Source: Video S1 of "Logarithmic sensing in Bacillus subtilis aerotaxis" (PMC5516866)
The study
The authors put swimming B. subtilis (strain OI1085) in the central test channel of a gas-permeable microfluidic device. Gas flowing in two flanking channels sets the oxygen level on each side. They image the cells and measure how they are distributed across the channel.

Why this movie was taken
It is an example of one experiment over time. At T=0 s the gas is switched from 20% oxygen on both sides to 0% on one side and 100% on the other; the oxygen-rich side is on the left. About three times the usual cell concentration was used. Top: phase contrast, bacteria black. Middle: cells found by the software, colours only tell cells apart. Bottom: B(x), normalised cell density across the channel (bars and line; 1 = uniform), x in µm, 0 to 600. Stated acquisition 1 frame per second; printed clock 0 to 368 s; many file frames are repeats.

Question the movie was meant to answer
How, if at all, does the distribution of bacteria across the channel change with time after the oxygen switch?

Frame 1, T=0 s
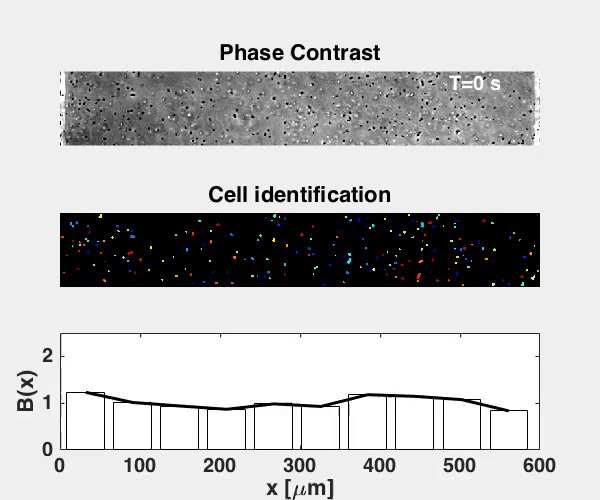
The system is a population of swimming *Bacillus subtilis*, rod-shaped cells that respire oxygen and move by rotating flagella. In this species, known work shows that attractants activate the kinase CheA, and phosphorylated CheY then favours the counterclockwise rotation that bundles the flagella into smooth runs, the reverse of the *E. coli* logic [PMC3513319]. Oxygen is sensed at least partly by HemAT, a soluble haem protein that feeds into CheA [PMC7542364]. Because a cell is too small to compare its two ends reliably, it compares oxygen over time as it swims, lengthening favourable runs between tumbles, while adaptation resets its sensitivity.

The experiment replaces equal oxygen on both flanks with 100% on one side and 0% on the other, asking whether these biased runs redistribute the population. Gas must first diffuse through the device and medium, so the gradient probably takes tens of seconds or more to form.

At the switch, the cells still reflect their uniform 20% history: they are scattered across the whole channel, and B(x) stays between about 0.84 and 1.23 with no consistent slope. Each bar appears to pool about ten times the cells drawn in the strip, so counting noise should be only about 0.05. The slight excess beside the future oxygen-rich wall, and the similar one near 400 µm, are therefore probably a real unevenness or uneven detection rather than chance. One still frame cannot show swimming itself.

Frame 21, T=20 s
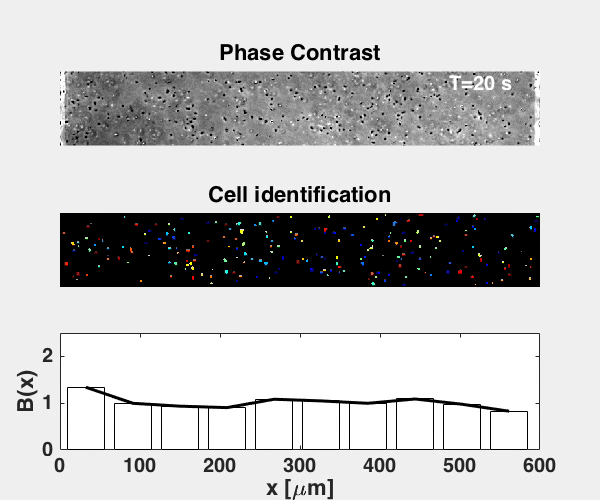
The population has barely redistributed 20 s after the switch, although its cells are probably swimming actively: identified cells occupy almost entirely new positions between samples about 3 s apart, while the overall profile hardly changes. Density at the oxygen-rich wall stays near 1.2 to 1.3 and reaches about 1.35 only in the last few seconds. The opposite edge stays near 0.85, and the weak excess around 400 to 450 µm drifts and flattens, as random mixing would allow.

Because the wall excess was there at the switch, it cannot by itself be a response to the new gradient. Trapping of swimmers along a surface is an unlikely source, since it should enrich both side walls and the opposite edge is the sparsest zone.

A lag is plausible: oxygen must first diffuse in, and frequent tumbles make net drift much slower than swimming speed. The share of cells in the anoxic half slips from about 51 to 48 or 49%, but flattening of the mid-channel excess could account for that. This and the small late rise at the wall may be the start of aerotaxis, but they are too close to the fluctuations to call.

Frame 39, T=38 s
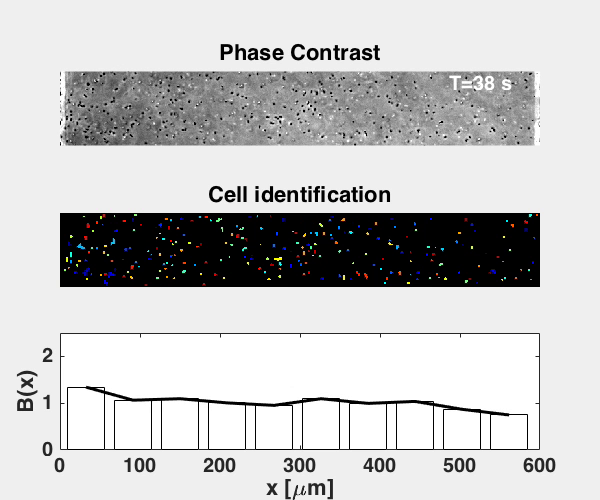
The population has probably begun to drift toward oxygen, but the bias is still weak. The cells' mean position shifts about 6 µm up the gradient between 20 and 38 s, and the anoxic half's share slips from about 49 to 47%. The two zones nearest the oxygen-free side thin unevenly, from about 0.98 to 0.87 and from 0.83 to 0.75, with the outermost staying near 0.75 over the last several seconds. The zones between about 70 and 180 µm gain slightly, mostly late, while the middle merely fluctuates.

Density at the oxygen-rich wall dips to about 1.27, then returns to 1.33, so the small rise I flagged at 20 s did not continue and was probably fluctuation.

Random mixing should refill the sparse anoxic edge rather than thin it further, so longer runs up the oxygen gradient are the more likely explanation. Cells near the 0% side might respond first because oxygen falls by the largest fraction there, and respiration by this dense population could deepen that fall; neither oxygen nor run length is measured here. Each zone scatters by about 0.05 between samples, so a single zone's change could still be chance.

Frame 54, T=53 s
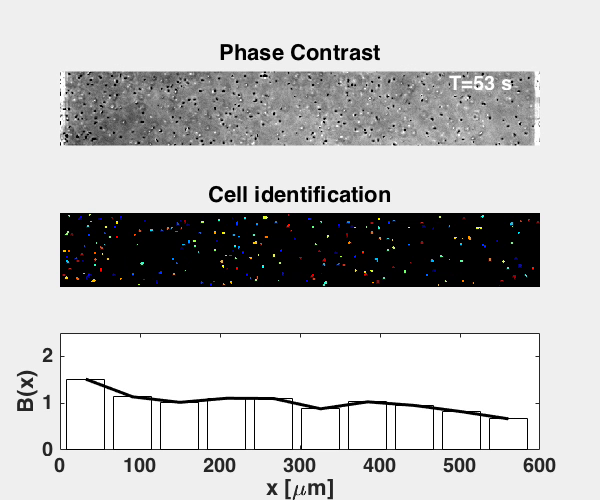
The population is now probably drifting up the oxygen gradient, and this is the strongest tilt so far. It did not build steadily: the ends first evened out, with the oxygen-rich wall near 1.29 and the anoxic edge near 0.85 at 46 s. Over the next 7 s they diverged at each sample shown, to about 1.5 and 0.67. The rebound means the thinning I noted at 38 s was at least partly fluctuation.

The middle stays near 1, wavering without a trend. That fits drift in a closed channel: mid-channel cells that leave are replaced from the anoxic side, so density changes first at the walls, where cells pile up or are not replaced. This could also explain early thinning at the far edge, without the stronger local response I proposed.

Longer up-gradient runs are the likely cause, but run lengths are not measured, and a few more seconds must show that the tilt persists.

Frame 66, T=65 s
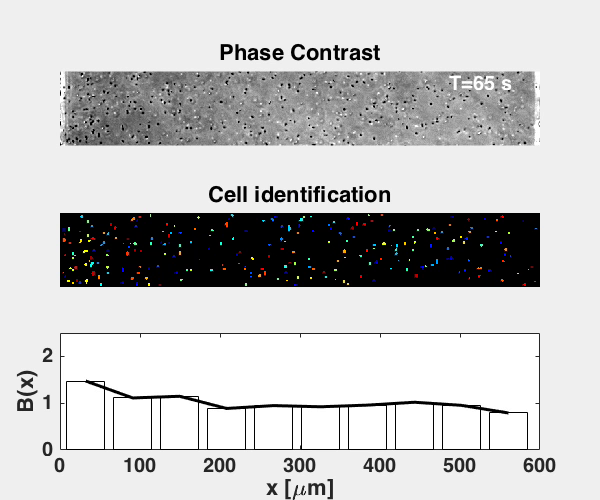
The population keeps its excess beside the oxygen-rich wall but adds little to it: density there dips to about 1.4 at 57 s and then holds near 1.47 to 1.49. This stays above the 1.2 to 1.3 of the first 20 s, so some cells have probably accumulated by aerotaxis.

Depletion at the anoxic side is less secure. The outermost zone recovers from 0.67 to about 0.8, and its neighbour from 0.82 to 0.95, so the strong tilt I reported at 53 s partly reflected a momentary low there.

The zones between about 180 and 290 µm thin from 1.1 to about 0.9 to 0.95. Cells from here may be moving toward oxygen, but the matching gain at 125 to 175 µm appears only in the last sample, and individual paths cannot be followed.

A weak run bias nearly balanced by random swimming and tumbling would give this slow, uneven change. It could be a pause while the bias is still developing, or ordinary fluctuation around a slow rise.

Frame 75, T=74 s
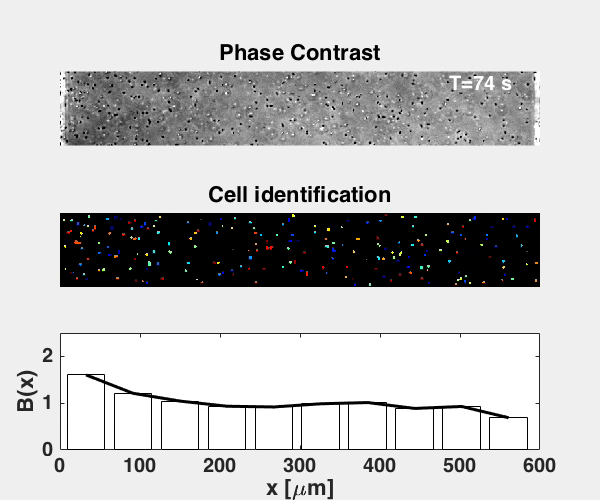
The population has resumed its drift toward oxygen, so the stall I noted at 65 s was probably a fluctuation around a slow rise. Density at the oxygen-rich wall climbs from 1.47 to about 1.6, the highest so far, with a small dip at 71 s. The next zone inward gains (1.12 to 1.21) while the third loses (1.15 to 1.04), as if cells were moving wallward.

At the anoxic edge, density drops from 0.8 to about 0.7 and stays there for three samples, making depletion more credible. The middle still hovers near 1, as expected if the cells leaving it are replaced.

Since 20 s, the wall zone's gain amounts to a net flux equivalent to only a few tenths of a µm/s, far below typical swimming speeds of tens of µm/s. Cells therefore probably still tumble and swim in all directions, with only slightly longer up-gradient runs, and random swimming already spreads some of the accumulated cells back.

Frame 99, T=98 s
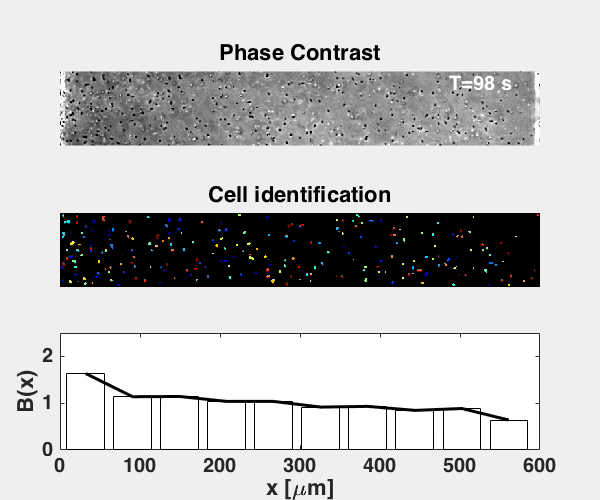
The population is holding its excess beside the oxygen-rich wall rather than adding much to it. Density there stays between about 1.57 and 1.68 and ends near 1.63, so the climb I described at 74 s has slowed or stopped. Probably up-gradient drift is now nearly offset by the random swimming that carries cells back out, although a brief pause like the one at 65 s remains possible.

The interior may now be starting to tilt too. The cells between 300 and 410 µm thin from about 1.0 to 1.05 down to 0.9 to 0.95 after 82 s, and those at 180 to 290 µm reach about 1.03. Density now falls almost continuously toward the anoxic side, as expected if wall effects gradually spread inward, but the full slope appears only in the last sample.

At the anoxic edge, depletion persists without deepening steadily: density swings between about 0.63 and 0.78 and ends at 0.64. Both ends remain steeper than the middle, so the population is probably not yet at steady state, though cells lingering at the oxygen-rich wall could contribute.

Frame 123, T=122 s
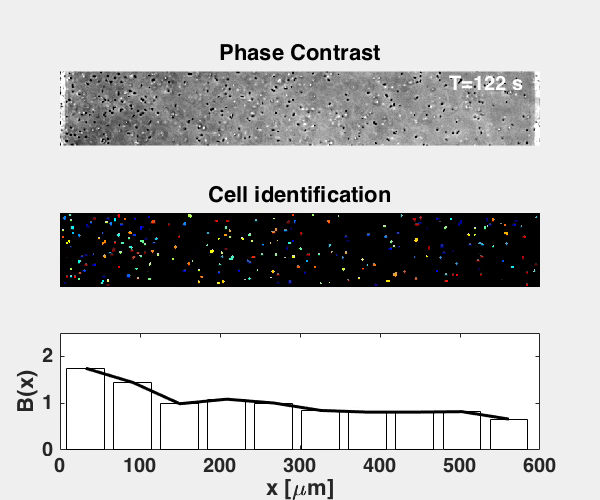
The population is still moving up the oxygen gradient, but the gain now goes mainly to the cells just inside the wall zone. Between 70 and 115 µm, density climbs unevenly from about 1.14 to 1.45, mostly after 106 s. The wall itself swings between 1.66 and 1.80 and ends near 1.74. My suggestion at 98 s that drift was nearly offset therefore holds at most for the wall, not for the population.

Random swimming and tumbling probably carry wall cells back out while biased runs return them, so the accumulation widens into a layer. A weaker oxygen response near the 100% side could also limit the wall peak, as could crowded cells being counted as one.

The cells supplying this layer come at least partly from the anoxic half, whose share slips from about 41 to 39%: beyond 300 µm density falls to about 0.8, mostly late, so interior thinning looks more credible. The 125 to 175 µm zone only fluctuates around 1.05, so it passes cells on about as fast as it receives them. The anoxic edge shows no further depletion, staying at 0.61 to 0.73.

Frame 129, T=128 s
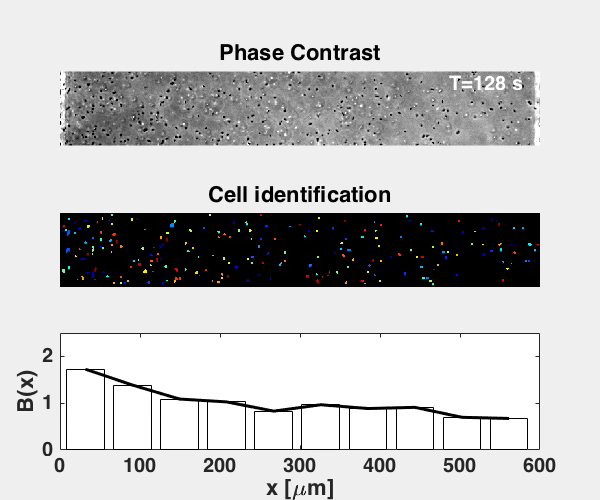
The population is keeping its accumulation near the oxygen-rich wall without enlarging it: density holds at 1.70 to 1.74 at the wall and eases from 1.45 to 1.38 in the next zone. Biased runs into this layer probably now nearly balance random swimming out of it, though 6 s is too short to call a steady state.

The interior mostly reshuffles. The cells between 300 and 465 µm recover from about 0.8 to 0.9 or more, so part of the interior thinning I described at 122 s was fluctuation. Cells swimming tens of µm/s could cross a zone in a few seconds, so single-zone swings such as the fall from 1.0 to 0.83 near 265 µm are expected.

Depletion may be widening at the anoxic side: the second-to-last zone falls from 0.82 through 0.78 to 0.70, nearly matching the edge, but this needs to persist.

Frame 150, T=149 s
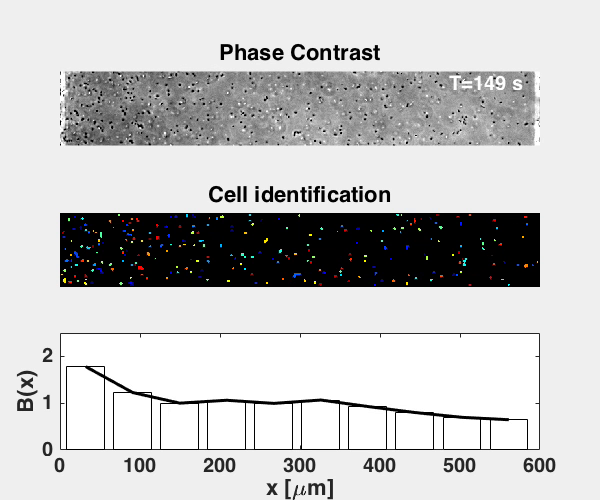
The population now mainly swaps cells within its oxygen-side layer rather than enlarging it. Wall density rises to 1.80, falls to 1.65, then reaches a new high of 1.87 before ending near 1.78, while the next zone mostly moves the opposite way, between 1.19 and 1.36. Together, these zones keep roughly 30% of the counted cells, against 20% if uniform. Biased runs into the layer therefore probably come close to balancing random swimming out of it, strengthening the near-balance I suggested at 128 s. The widening I described at 122 s was at least partly fluctuation, since the second zone does not keep its 1.45.

Depletion beside the anoxic wall looks more secure: the edge stays near 0.62 to 0.67 and its neighbour at 0.69 to 0.79. Between these flanks, density stays fairly flat near 1 from about 150 to 350 µm. Mixing across the whole channel may need minutes, so the interior could still be adjusting, or the oxygen response could be weaker there.

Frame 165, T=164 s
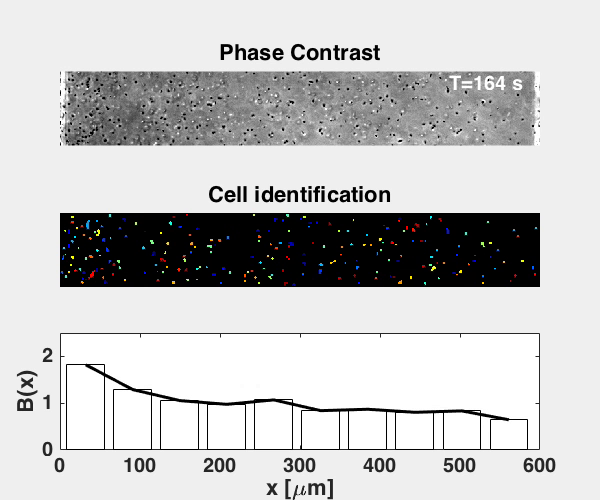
The population holds its oxygen-side layer at nearly constant size, which further supports near-balance between biased runs in and random swimming out. Density at the wall stays between 1.78 and 1.82, steadier than the swings up to 149 s. The next zone rises from 1.23 to 1.33 and settles near 1.29 without the wall losing cells, so the exchange between them that I described at 149 s is not evident here.

The clearest change is mid-channel: the 300 to 350 µm zone thins from 1.06 to about 0.84, mostly over the first 10 s. The flat stretch I noted at 149 s therefore now ends near 300 µm, with density about 1 or higher on the oxygen side and below 1 beyond. This may be the interior still supplying cells up the gradient, but a local fluctuation is possible.

At the anoxic edge, density dips to 0.57 and returns to 0.65, while its neighbour rebounds to 0.84 in the last sample, leaving only the edge's depletion secure.

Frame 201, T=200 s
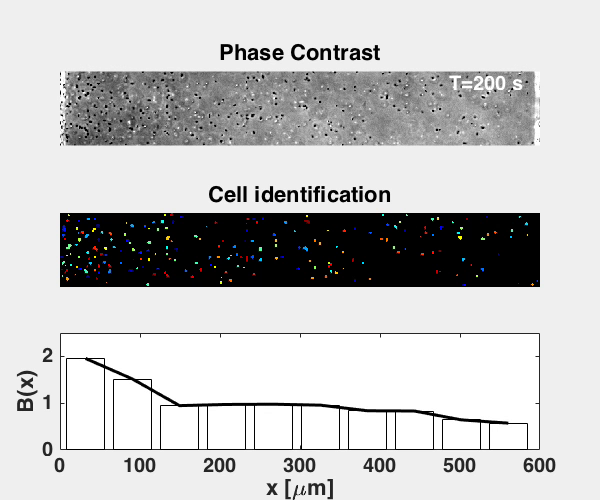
The population is still slowly concentrating toward oxygen, so the near-balance I described at 149 and 164 s was probably a slow phase of accumulation rather than steady state. Wall density fluctuates between 1.80 and 1.87 until about 188 s, then climbs unevenly to a new high near 1.95, while the next zone ends near 1.5. Together they now hold about 34% of counted cells, up from 31%.

The last step looks largely like a shift within the oxygen-side third: the 125 to 175 µm zone drops from 1.13 to 0.95, while the total for the first three zones barely changes. This would fit biased runs drawing nearby cells wallward, but one sample could also be chance.

Depletion is now more convincing beside the anoxic edge, where the second-to-last zone falls unevenly from 0.83 to 0.64. The edge itself fluctuates between 0.52 and 0.69. The 300 to 350 µm zone recovers to 0.95, so its thinning at 164 s was probably fluctuation.

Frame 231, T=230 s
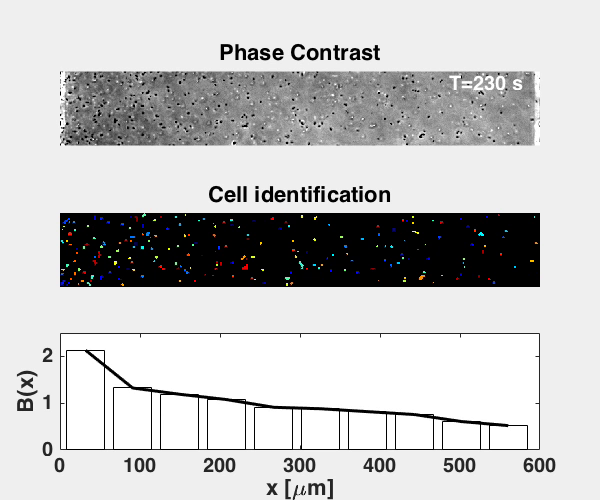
The population is still drifting up the oxygen gradient, and the tilt now reaches across the whole channel. Wall density passes 2 by 210 s, holds, then rises to about 2.13, a new high. The second zone slips unevenly from 1.5 to 1.33, so these two zones still hold about 34% of cells. The zones between 125 and 230 µm gain, ending near 1.19 and 1.08. Their earlier dip had vanished by 210 s, so the local supply I proposed at 200 s was probably fluctuation.

The anoxic half loses cells modestly, from about 37% to 35% of the count, suggesting that biased runs are still carrying cells across the middle. Although neighbouring zones trade rank between samples, density finally falls continuously to about 0.52 at the anoxic edge, as expected once wall effects have mixed inward.

The drop next to the wall remains much steeper than the interior slope. Within it, the identified cells thin out gradually over about the first 100 µm instead of crowding into the last few µm, which favours a stronger local run bias over cells merely lingering along the wall.

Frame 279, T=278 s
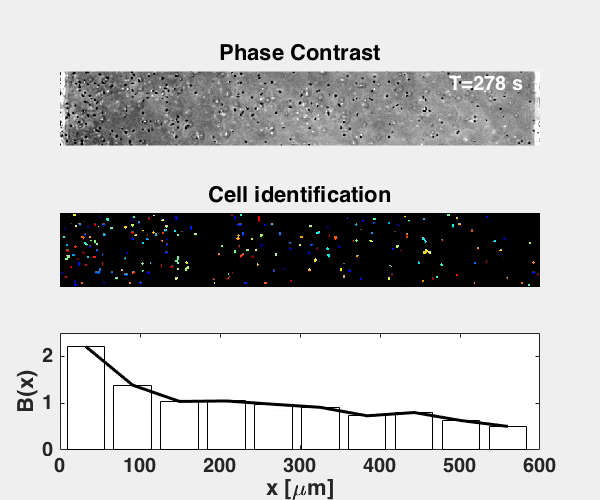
The population's drift has slowed to a near stop, so biased runs up the oxygen gradient may now be nearly balanced by random swimming back down it. The two zones nearest the oxygen-rich wall hold a steady 34 to 36% of cells and the anoxic half about 35 to 38%, with no trend for almost 50 s. The balance is dynamic: cells are rearranged at every sample while the profile stays about fourfold denser at the rich wall than at the anoxic edge.

Wall density swings between 2.00 and 2.18, dipping at 263 to 267 s, then reaches 2.21 as the 125 to 175 µm zone falls to 1.04. An earlier plateau also gave way to a rise, so this could be another pause in a slow accumulation rather than steady state.

The steep drop beside the wall persists during this plateau, so it is probably not just a leftover of slow mixing. Stronger local bias remains the better candidate, because the identified cells still thin out gradually from the wall rather than forming a thin layer on it.

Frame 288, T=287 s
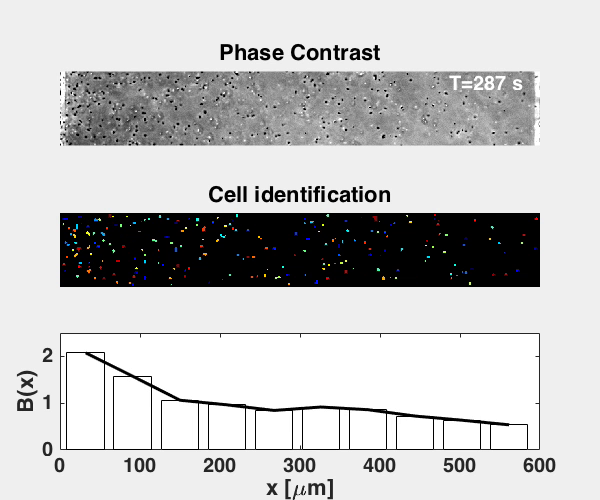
The population stays close to its dynamic steady state, with cells moving around within the oxygen-side layer rather than joining it. The two zones nearest the oxygen-rich wall still hold about 35 to 36% of cells and the anoxic half about 34 to 36%. Within the layer, wall density eases at each sample from 2.21 to 2.09 as the next zone climbs from 1.38 to 1.57. The high at 278 s was therefore probably fluctuation, not renewed accumulation.

This exchange bears on why density drops so steeply beside the wall. In other swimming bacteria, surface trapping holds cells within a few µm of a wall, so lingering alone should not enrich cells 70 to 115 µm away near steady state. That enrichment favours a stronger run bias up the oxygen gradient on this side, though lingering could still add to the wall peak.

Mid-channel, the dip to 0.84 near 265 µm appears only in the last sample and is probably reshuffling. The anoxic edge stays depleted near 0.5 to 0.55.

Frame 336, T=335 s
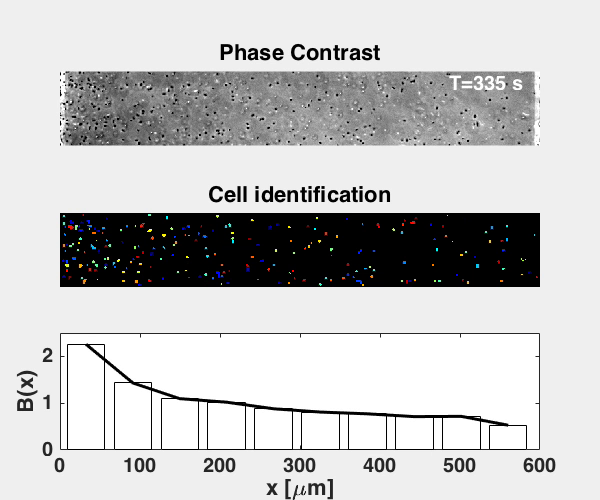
The population changes little from sample to sample but is still accumulating very slowly. Averaged over this interval, the two zones nearest the oxygen-rich wall hold about 36% of cells and the anoxic half between 33 and 36%, against about 35 and 36% between 230 and 278 s. Wall density swings from 2.04 to 2.36 as cells trade places with the next zone, then ends near 2.25; its average of about 2.2 is slightly above the earlier 2.1. Each difference is small, but all point toward oxygen, so biased runs probably still slightly outweigh random swimming back. The dip I noted near 265 µm fills within 8 s, confirming reshuffling.

If drift and random swimming nearly balance, the fractional slope of density reports local run bias relative to spreading. Over the 150 µm nearest the rich wall it is several-fold steeper than in the interior. Sensing of fractional oxygen change in a straight gradient should instead favour the anoxic side, weakening my suggestion at 38 s. Respiration could steepen the gradient near the source, and wall trapping could contribute; oxygen is not measured.

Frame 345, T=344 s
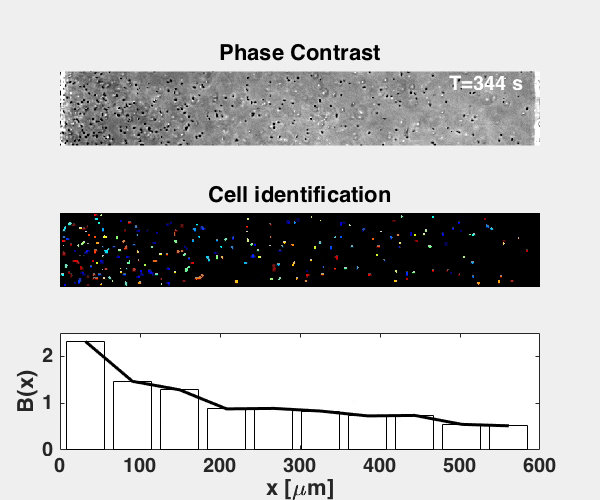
The population is still creeping toward oxygen, and its oxygen-side layer now reaches deeper into the channel. The 125 to 175 µm zone rises from 1.10 to about 1.3 within 3 s and stays at 1.23 to 1.30, while the zone just beyond it thins from 1.02 to 0.88. The three zones nearest oxygen thus rise from about 47% of the counted cells to about 50% and stay there for three samples. That is several times the usual sample scatter of this share, so it is hard to put down to chance alone, though the third zone's sudden jump could overstate it.

Wall density stays between 2.2 and 2.3, and the anoxic half holds about 32 to 34%, in line with the slow accumulation I described at 335 s. The second-to-last zone also thins, from 0.71 to 0.54.

The steep part of the profile now extends to about 200 µm, rather than the 150 µm I gave. Wall trapping should not reach that far, so the broader layer favours a stronger run bias on the oxygen-rich side.

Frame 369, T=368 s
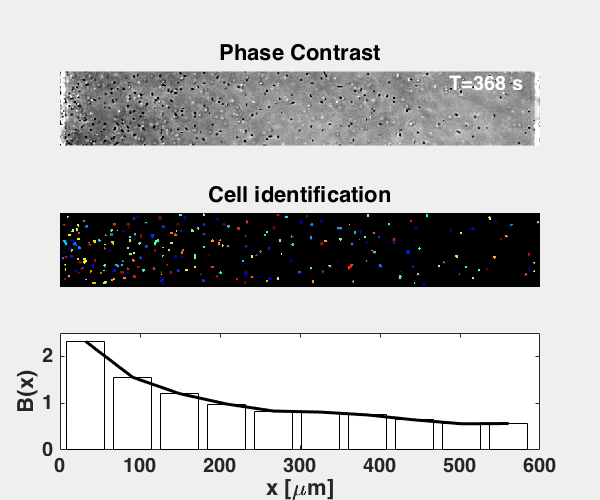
The population is close to a dynamic steady state but has probably not quite reached it: cells keep changing places, and biased runs toward oxygen only slightly exceed random swimming back. The three zones nearest oxygen hold about 48 to 51% of cells, up from about 47% before 336 s, the anoxic half about 32 to 33%, down from 34 to 35%, and wall density averages 2.3 rather than 2.2. Within these last 24 s most of these measures show no clear trend, so the remaining drift is slow. A small change in how well cells are detected along the channel could mimic part of it.

The sharp drop I placed near 200 µm at 344 s was partly chance: the 125 to 175 µm zone fluctuates between 1.11 and 1.24, the next refills to about 0.98, and the profile now falls smoothly to about 250 µm. Its fractional slope there is roughly two to three times steeper than beyond, still pointing to stronger run bias on the oxygen-rich side.

Since the switch, wall density has risen from about 1.2 to 2.3 while the anoxic edge has fallen from about 0.85 to 0.56, mostly within 230 s. Density still peaks at the oxygen-rich wall, so these cells show no net avoidance of high oxygen, though local oxygen is unmeasured.

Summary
*Bacillus subtilis* cells swim in runs broken by tumbles. They compare oxygen over time, at least partly through HemAT signalling to CheA (known from other work), and probably lengthen runs that carry them up the gradient. At 0 s the cells were nearly uniform. Their mean position began creeping toward oxygen within about the first half minute, at only about 0.4 µm/s, so the profile looked almost unchanged until about 40 s. By 53 to 74 s cells were accumulating beside the oxygen-rich wall (B about 1.5 to 1.6) and thinning at the anoxic edge. The wall zone reached about 1.8 by 149 s, while the interior tilted only later. By 230 s density fell across the whole channel, from about 2.1 to 0.52. The profile then paused until about 280 s and crept on, ending near 2.3 and 0.56. The population is probably close to a dynamic steady state, with up-gradient drift almost balanced by random swimming. Single-zone swings of about 0.1 came from counting noise and cells swimming between zones.

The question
The population redistributes toward oxygen. It goes from nearly uniform at 0 s, through a modest wall excess at 65 s and a clear accumulation at 149 s, to a strong tilt at 278 s that sharpens slightly by 368 s. The ratio between the two edges rises from about 1.5 to 4, most of it within 230 s. The movie answers clearly that the distribution changes, in which direction, and over minutes. It answers only partly when the response starts, because an initial unevenness was relaxing at the same time, and when it settles: the three zones nearest oxygen still rose from about 46 to 50% of cells between 278 and 368 s. It does not show the mechanism: run lengths and oxygen are not measured, and no unswitched or side-swapped control is shown.

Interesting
First, the final profile is fractionally about two to three times steeper within 250 µm of the oxygen-rich wall than beyond. Respiration by this dense population may bend the oxygen gradient, or run bias may differ with oxygen level. Wall trapping can explain little of it: the cells thin out gradually over 100 µm or more instead of forming a thin layer on the wall. I am fairly sure of the shape, unsure of the cause. Dilute the cells, map oxygen with a quenchable dye, and swap the gases.

Second, density peaks beside the 100% side, with no net avoidance, whereas some other bacteria, such as *Azospirillum brasilense*, treat high oxygen as a repellent [PMC6525433]. I am moderately sure; the few µm closest to the wall are hard to count, and local oxygen is unknown. Use finer zones, oxygen mapping and *hemAT* mutants.

Third, about a third of cells remain in the anoxic half. They may be random-swimming visitors, or oxygen-starved cells that swim slowly and return late. This is a guess; tracking individual speeds against local oxygen would separate these.

